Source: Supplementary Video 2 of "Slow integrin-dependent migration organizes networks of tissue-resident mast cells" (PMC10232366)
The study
The authors ask how mast cells, long-lived immune cells resident in tissues, move and position themselves, and what part integrin adhesion receptors play. They compare wild-type mouse mast cells with cells lacking talin-1 (Tln1−/−), a protein that binds integrin tails, is needed for integrin activation and couples them to actin.

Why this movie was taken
It compares the two genotypes on a cell-derived matrix. Mast cells cultured from mouse bone marrow express Lifeact-GFP (green, labels F-actin). They were placed on a 3D fibronectin matrix made by mouse embryonic fibroblasts and labelled with rhodamine-fibronectin (orange), with the growth factor SCF (KIT ligand) added. Spinning-disk confocal. Left: WT; right: Tln1−/−. Top panels: time-lapse seen from above (x,y). Bottom panels: still side views (z), which do not change. The frames print "Time interval 12min"; it is unclear whether this is the step between frames or the total duration. No running clock or scale bar is visible.

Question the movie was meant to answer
How do mast cells with and without talin-1 behave on a fibronectin matrix, in shape, movement and position relative to the fibres?

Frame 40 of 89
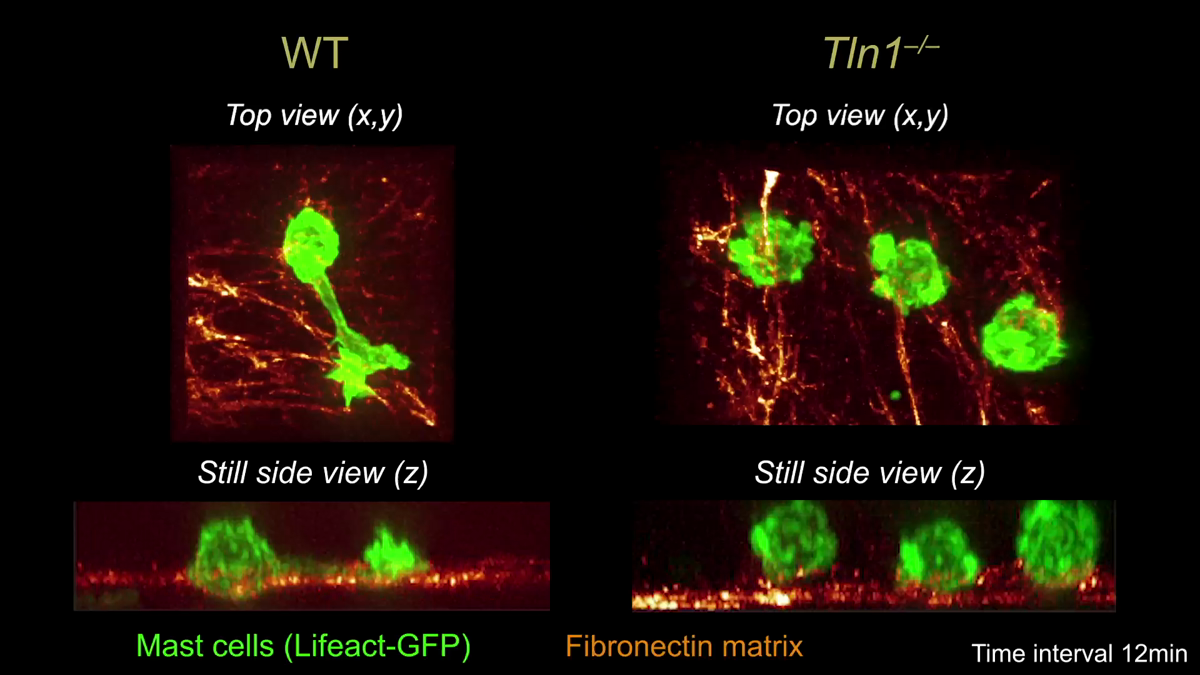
Mast cells in tissue live among fibronectin-rich fibres, which they can grip through integrins. Talin-1 binds the integrin tail, switches the receptor to its high-affinity state and ties it to actin, so that actin flow can pull on the matrix. SCF acting through KIT supplies a stimulus known to promote mast cell adhesion and actin remodelling. Removing talin-1 therefore asks which behaviours need that grip, and which the actin cortex can produce alone.

The wild-type cell is strongly polarised: a rounded body, probably holding the nucleus, joins through a thin actin-containing stalk to a spread, multi-pronged end lying among fibres. This suggests anchorage at separate sites with tension between them, although two cells linked by a tether cannot be excluded from one frame. In the still side view both parts contact the fibronectin layer, and the larger body reaches into it.

The three Tln1−/− cells are compact and rounded, without a long process or clear front. Their F-actin still forms lobes and ruffles, so losing talin-1 has not abolished cortical actin assembly; the missing element is probably its coupling to the fibres. In the side view they sit mostly above the layer, touching it at their bases, so fibres crossing them from above need not mean attachment. Movement cannot yet be judged.

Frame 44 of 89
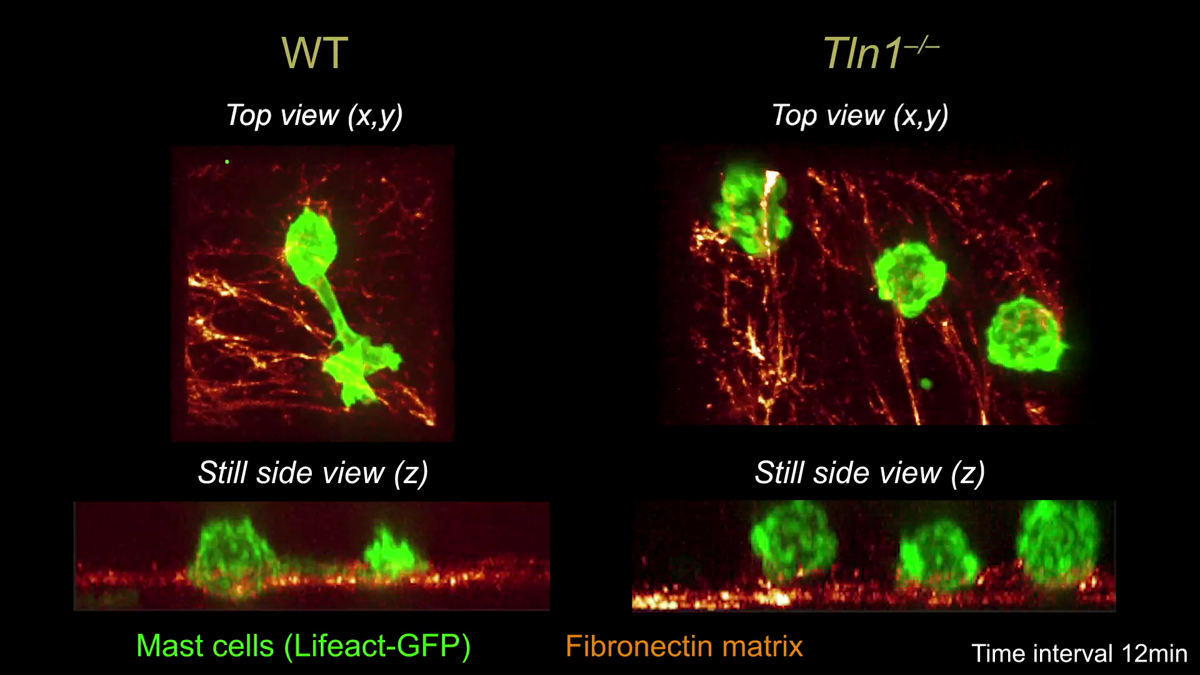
Without talin-1, the mast cells keep remodelling their cortex but one fails to hold its place. The knockout cell beside the thick fibre shifts by about half its diameter, mostly late in the interval, while the fibres stay still. Its two neighbours remain nearly in place: one takes in a large lobe and becomes rounder, and the other redistributes its F-actin and smooths its outline. Actin assembly and contractility therefore still change cell shape, probably with too little grip to spread. The shift could be active crawling, rolling or passive drift of a weakly held cell; a small loose fragment also moves, but in another direction, so uniform stage drift is unlikely.

The wild-type cell keeps its body and stalk in place while its spread end remodels, broadening sideways as its pointed prongs become blunter. This fits stable anchorage with local protrusion turnover, presumably through talin-linked integrins. The fibres show no obvious displacement, so pulling on them is not demonstrated.

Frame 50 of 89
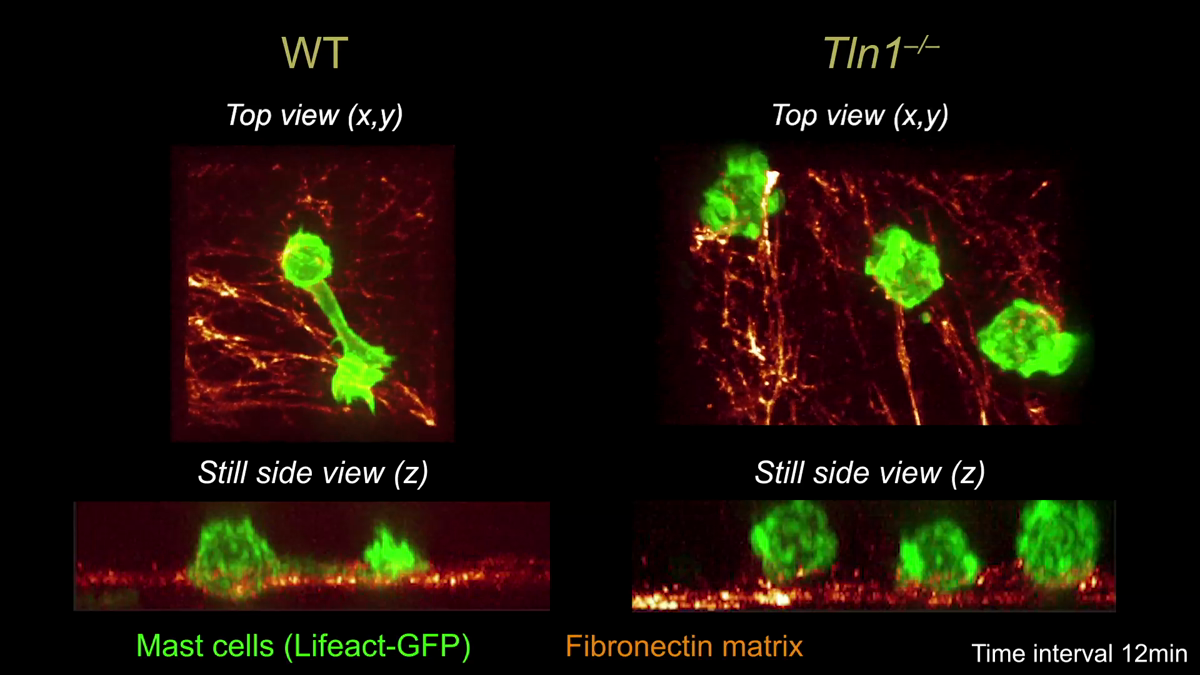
The wild-type cell is pulling on the matrix and letting go of it at one end. Its body withdraws its far edge toward the stalk by about a third of the body's width and rounds up in steps, leaving behind the fibre patch it had bordered. As it leaves, that patch springs back slightly away from the cell, while fibres still against the body's flank are dragged the other way, toward the stalk, by about one-twentieth of the body's width. Distant fibres barely move, so this is not drift. The pairing fits adhesions failing at the far edge under actomyosin tension while others keep hold; in fibroblasts on deformable fibres, rear adhesion failure likewise lets the matrix recoil as the body moves forward (PMC6414652). The stalk persists. The spread end draws in its side prongs and gathers into a fan pointing away from the body, with little forward gain.

The talin-1-deficient cells still deform without elongating, and no comparable pull on the fibres is seen around them. The one by the thick fibre slips partly away from it as its lobes rearrange, the middle cell barely shifts, and the third widens through a broad side lobe. The loose fragment drifts about a cell diameter, roughly the same way as the slipping cell, so passive motion remains possible there.

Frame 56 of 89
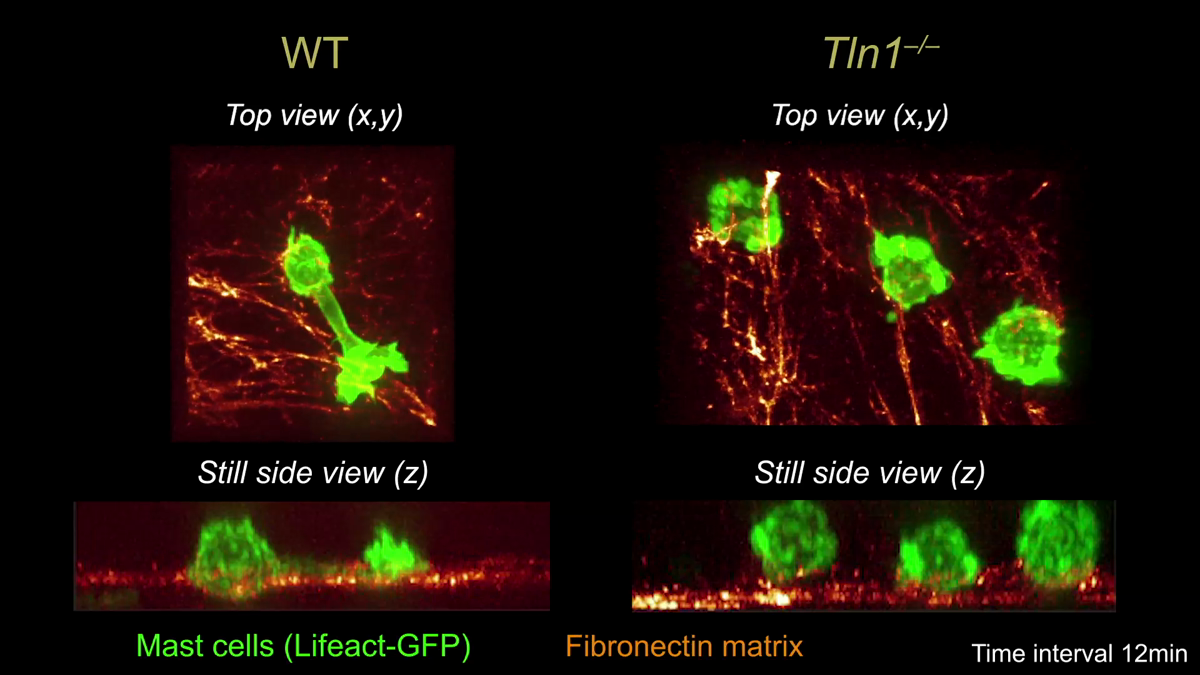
The wild-type cell has slowed its shortening and is protruding again at both ends. The spread end replaces its fan with two blunt lobes that diverge, one of them over ground with few visible fibres, while the body sends out a small pointed extension on the side it had just withdrawn. The body's far edge nearly stops, although its opposite edge creeps a little further toward the stalk. The fibres dragged along the body's flank stay displaced and do not spring back, so the cell is probably still holding them under load. Anchorage at both ends would let actin-driven protrusions spread while that tension is kept.

The talin-1-deficient cells can polarise, but only briefly. The middle cell concentrates F-actin on one side and pushes out a pointed lobe, which then shortens and swings round without clearly moving the cell body. Its neighbour draws in the broad side lobe, rounds up, then forms short corners elsewhere. Protrusion signalling thus persists, presumably without lasting grip. The cell at the thick fibre moves back over it, so its earlier slip was not steady departure. The loose fragment shifts sideways, then stops, which argues against one shared drift.

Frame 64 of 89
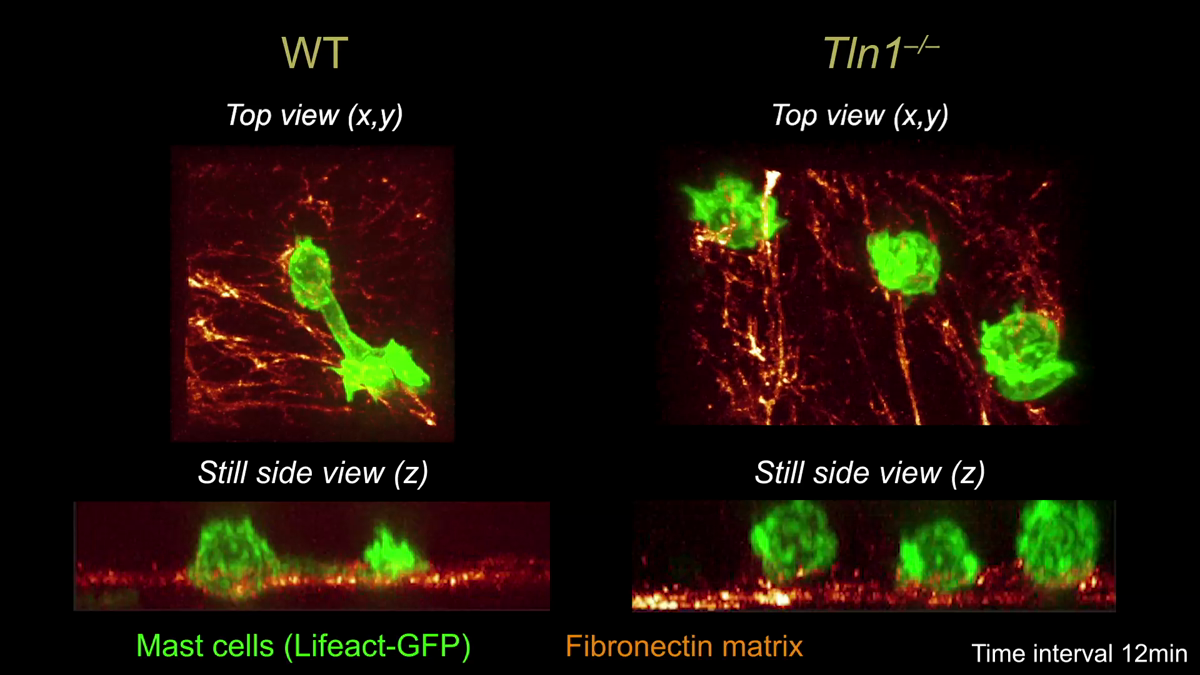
The wild-type cell is favouring one of its two competing protrusions, and its body is following part of the way. The lobe pointing away from the body first swells into a rounded knob, then flattens and broadens along the fibre there, while the other prongs shorten into a wider base. At the other end the body's far edge advances by about a fifth of its width, and a rounded lobe swells from the body alongside the stalk. The base of the stalk, where the spread end branches, stays put. The body is thus drawn toward a fixed anchor, probably by contraction, with cell contents perhaps squeezed forward into the lobe. The knob could be pressure-driven before actin and adhesions stabilise it, but that is a guess.

The talin-1-deficient cells keep making short-lived protrusions without elongating. The middle cell's pointed lobe gives way to a broad lobe on another side, which folds back into a round, ruffled cell. Its neighbour ends with a broad curved ruffle, and the cell at the thick fibre grows spiky edges but stays across it. The loose fragment appears on the middle cell's other side, then disappears, suggesting it floats freely.

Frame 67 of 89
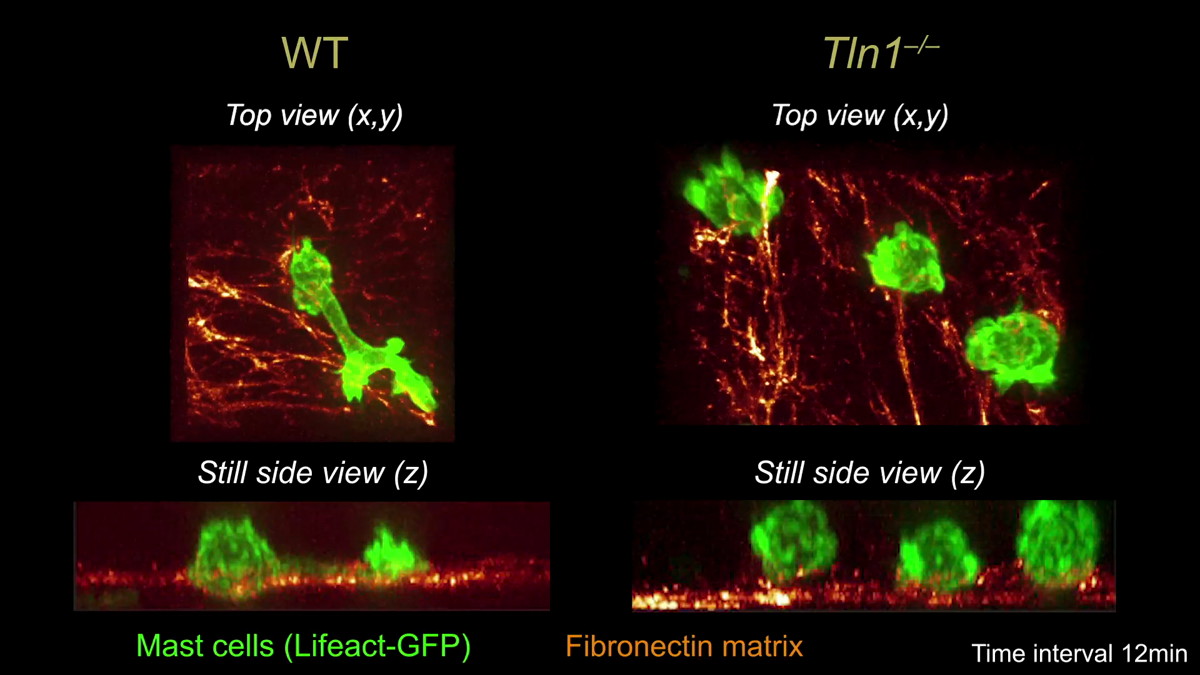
The wild-type cell is turning its favoured protrusion into a distinct arm. That lobe lengthens along the fibre leading away from the body, while the broad base thins into a concave arch between this arm and a shorter prong. Inward-curved edges between separate tips are typical of adherent cells under contractile tension, so the tips are probably held by talin-linked integrins while unsupported cortex between them draws in. On the opposite flank a pointed corner narrows and rounds into a small knob. The body's far edge creeps only slightly forward and the stalk holds its place, so the front is still reaching faster than the rear follows, and the fibres show little further displacement.

The talin-1-deficient cells again change shape without gaining a stable front. The cell at the thick fibre exchanges its spiky edges for several petal-like lobes, mostly on the side away from the matrix strands below it, yet stays across the fibre. The middle cell sharpens a few corners and begins a small rounded bud. Its neighbour's curved ruffle compacts, then a rounded bulge appears late on the side facing the middle cell. Actin can drive these lobes, but none becomes an extended, anchored arm.

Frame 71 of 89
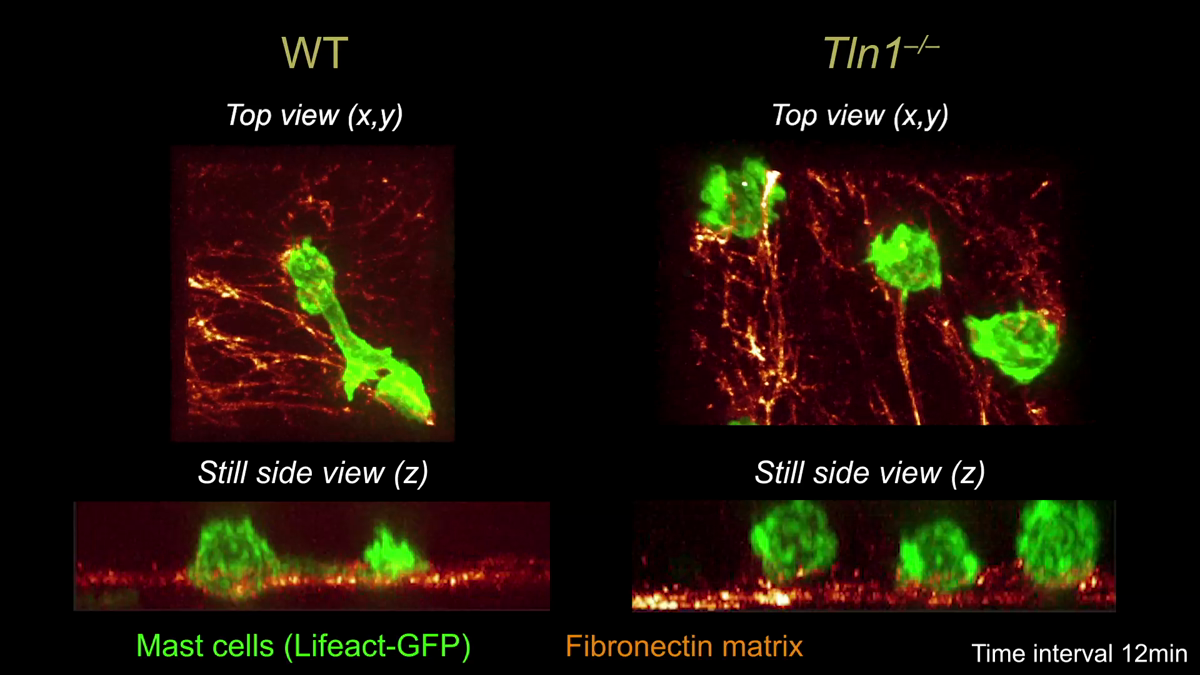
The wild-type cell is putting more of its spread end into the favoured arm. The arm swells into a broad, F-actin-rich paddle that reaches the bright end of the fibre, while the flank knob is absorbed and the opposite prong narrows. The concave arch closes to a small gap as the paddle widens, so the web there is remodelled rather than held permanently under tension. The body's far edge and the lobe beside the stalk stay almost where they were, so the front now spreads without the body advancing further.

The talin-1-deficient cells show faster turnover without such consolidation. The middle cell gathers F-actin on one side and enlarges its bud into a small rounded, bleb-like protrusion that is gone by the end, while a fine spike forms along the fibre beneath it and stays, so thin contact without talin-1 is possible. Its neighbour replaces the rounded bulge with a pointed lobe as it compacts. The cell at the thick fibre draws in its petals and becomes narrower, remaining beside the fibre.

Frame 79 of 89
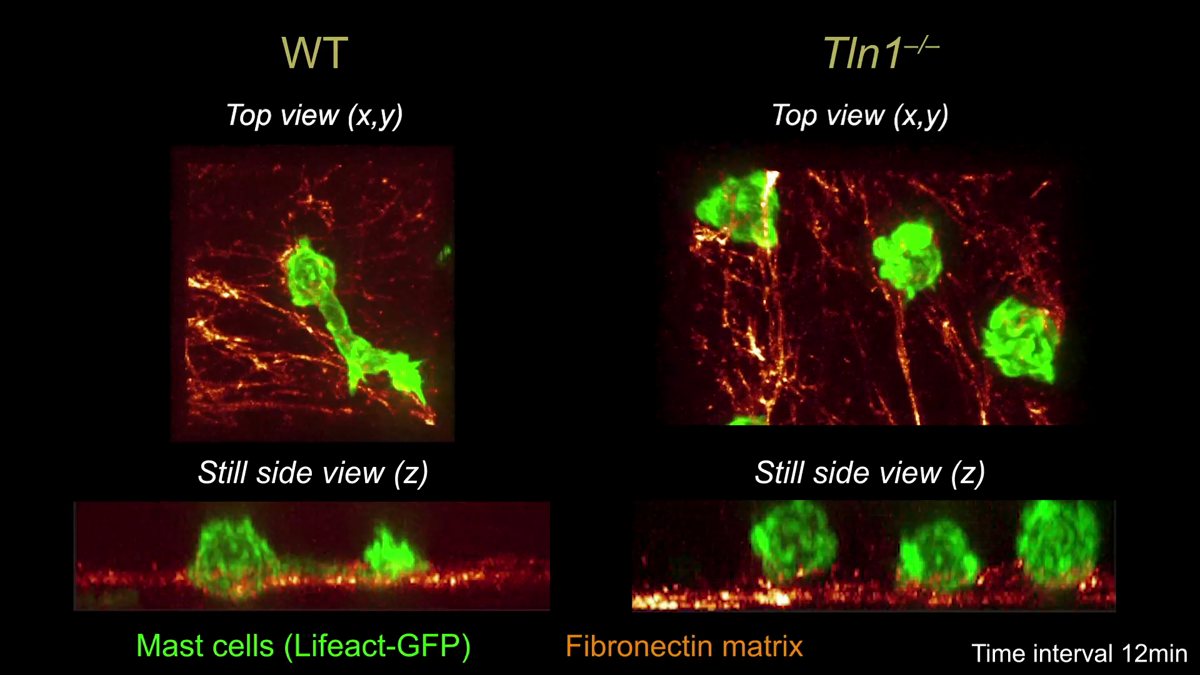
The wild-type cell is giving up part of its favoured arm. The paddle first draws in the margin that covered the fibre and bulges off it on the opposite flank, then breaks into spiky corners and shrinks, leaving a smaller, F-actin-dense end with short prongs. Its tip retreats from the fibre's end by about a quarter of the body's width. Extension along a fibre was therefore exploratory: adhesions at the arm's tip probably let go while those nearer the stalk held, because the stalk's base barely moves. The lobe beside the stalk is taken back into the body, which becomes rounder and keeps a short stub at its far edge. The cell stays elongated through this loss, which suggests several separate anchor sites.

The talin-1-deficient cells again withdraw their broad protrusions. The third cell's pointed lobe broadens and frays, then is drawn in, leaving a compact, folded cortex. The middle cell rounds, then late on bulges into smooth lobes, possibly contractility-driven blebs; its fine spike along the fibre outlasts these changes, so a thin contact can last without talin-1. The cell at the thick fibre becomes wedge-shaped, with one edge along the fibre, so contact persists without elongation. Part of a fourth cell comes into view at the field's edge, too little to judge its shape.

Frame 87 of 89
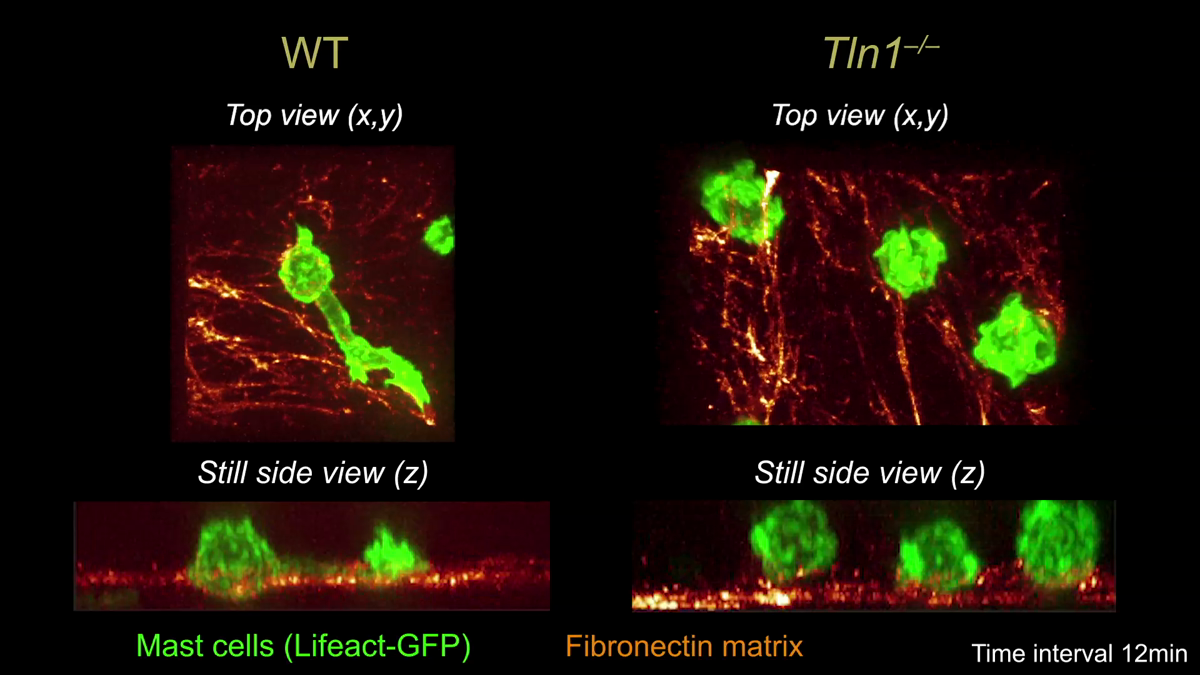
The wild-type cell is rebuilding the arm it had partly lost. The spiky, shortened end fills out into a smooth, curved arm along the same fibre, but its tip advances only about a tenth of the body's width and stays short of the fibre's end. Fine processes from the arm merge into a hook that curves toward the prong nearer the stalk, bordering the gap between them. Thickening along the same path suggests that the fibre guides protrusion, probably because integrin contacts there are made, stabilised and released. At the other end the body's stub lengthens by about a quarter of the body's width and the body edges slightly back toward it, while the stalk's base stays put. The cell is thus protruding at both ends around a held middle rather than migrating. A second, rounded cell or cell part enters at the field's edge; too little is visible to say whether wild-type cells can also be round here.

The talin-1-deficient cells keep cycling through ruffles. The middle cell absorbs its smooth lobes and becomes a round, crinkled cell. The third passes from broad frills through curved folds to short corners. The cell at the thick fibre loses its wedge shape and rounds up across it, showing that alignment with the fibre did not last.

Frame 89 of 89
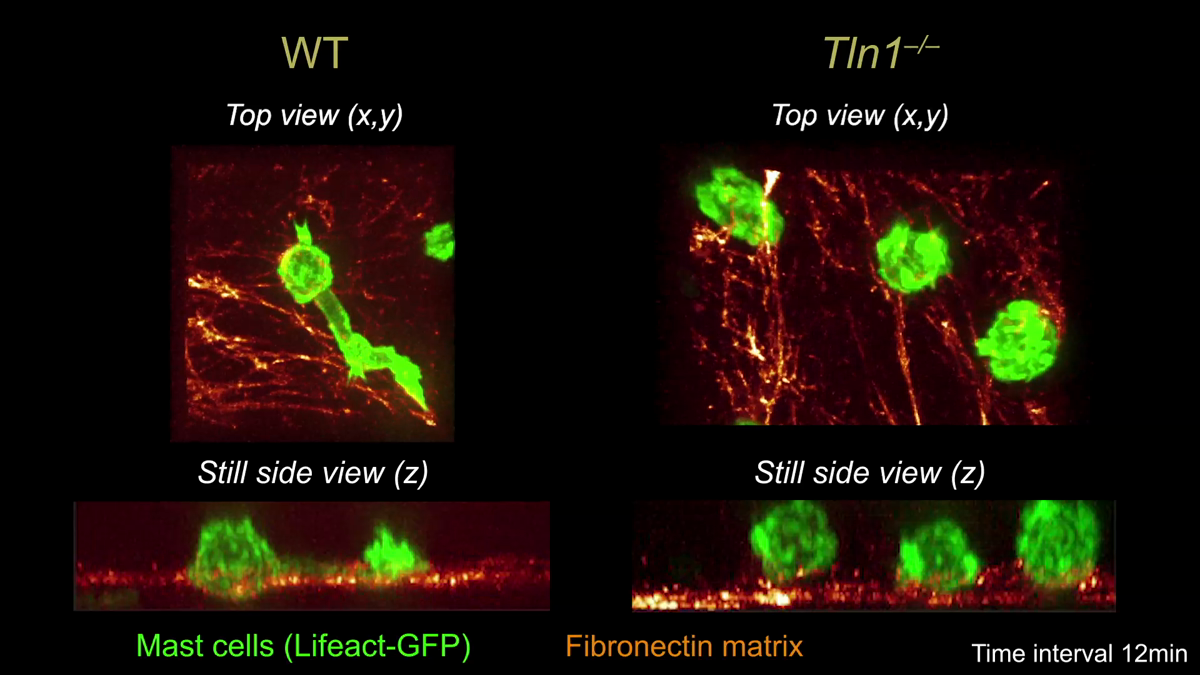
The wild-type cell ends still reworking both ends around a held stalk. The arm draws in its hook, so the gap beside it opens and the arm's edge becomes straighter and more angular, while its tip keeps its place along the fibre. The stub at the body's far edge forks into two short prongs, so protrusion continues there too. Body and stalk stay put in this interval, consistent with several talin-linked anchor sites that let one contact change while others hold.

The talin-1-deficient cells again lose what they build. The third cell draws in most of its corners and becomes nearly round, and the middle cell gathers F-actin into patchy lobes with only tiny spikes. The cell at the thick fibre stretches into an oval, but obliquely across the fibre, so it is probably not following it as a guide.

Overall, talin-1 appears dispensable for cortical actin dynamics but needed for lasting elongation along the matrix. The wild-type body ended about half its width nearer the spread end, whose branch point never moved, and it visibly displaced fibres on the way. With one wild-type cell fully in view, differences in migration remain unproven.

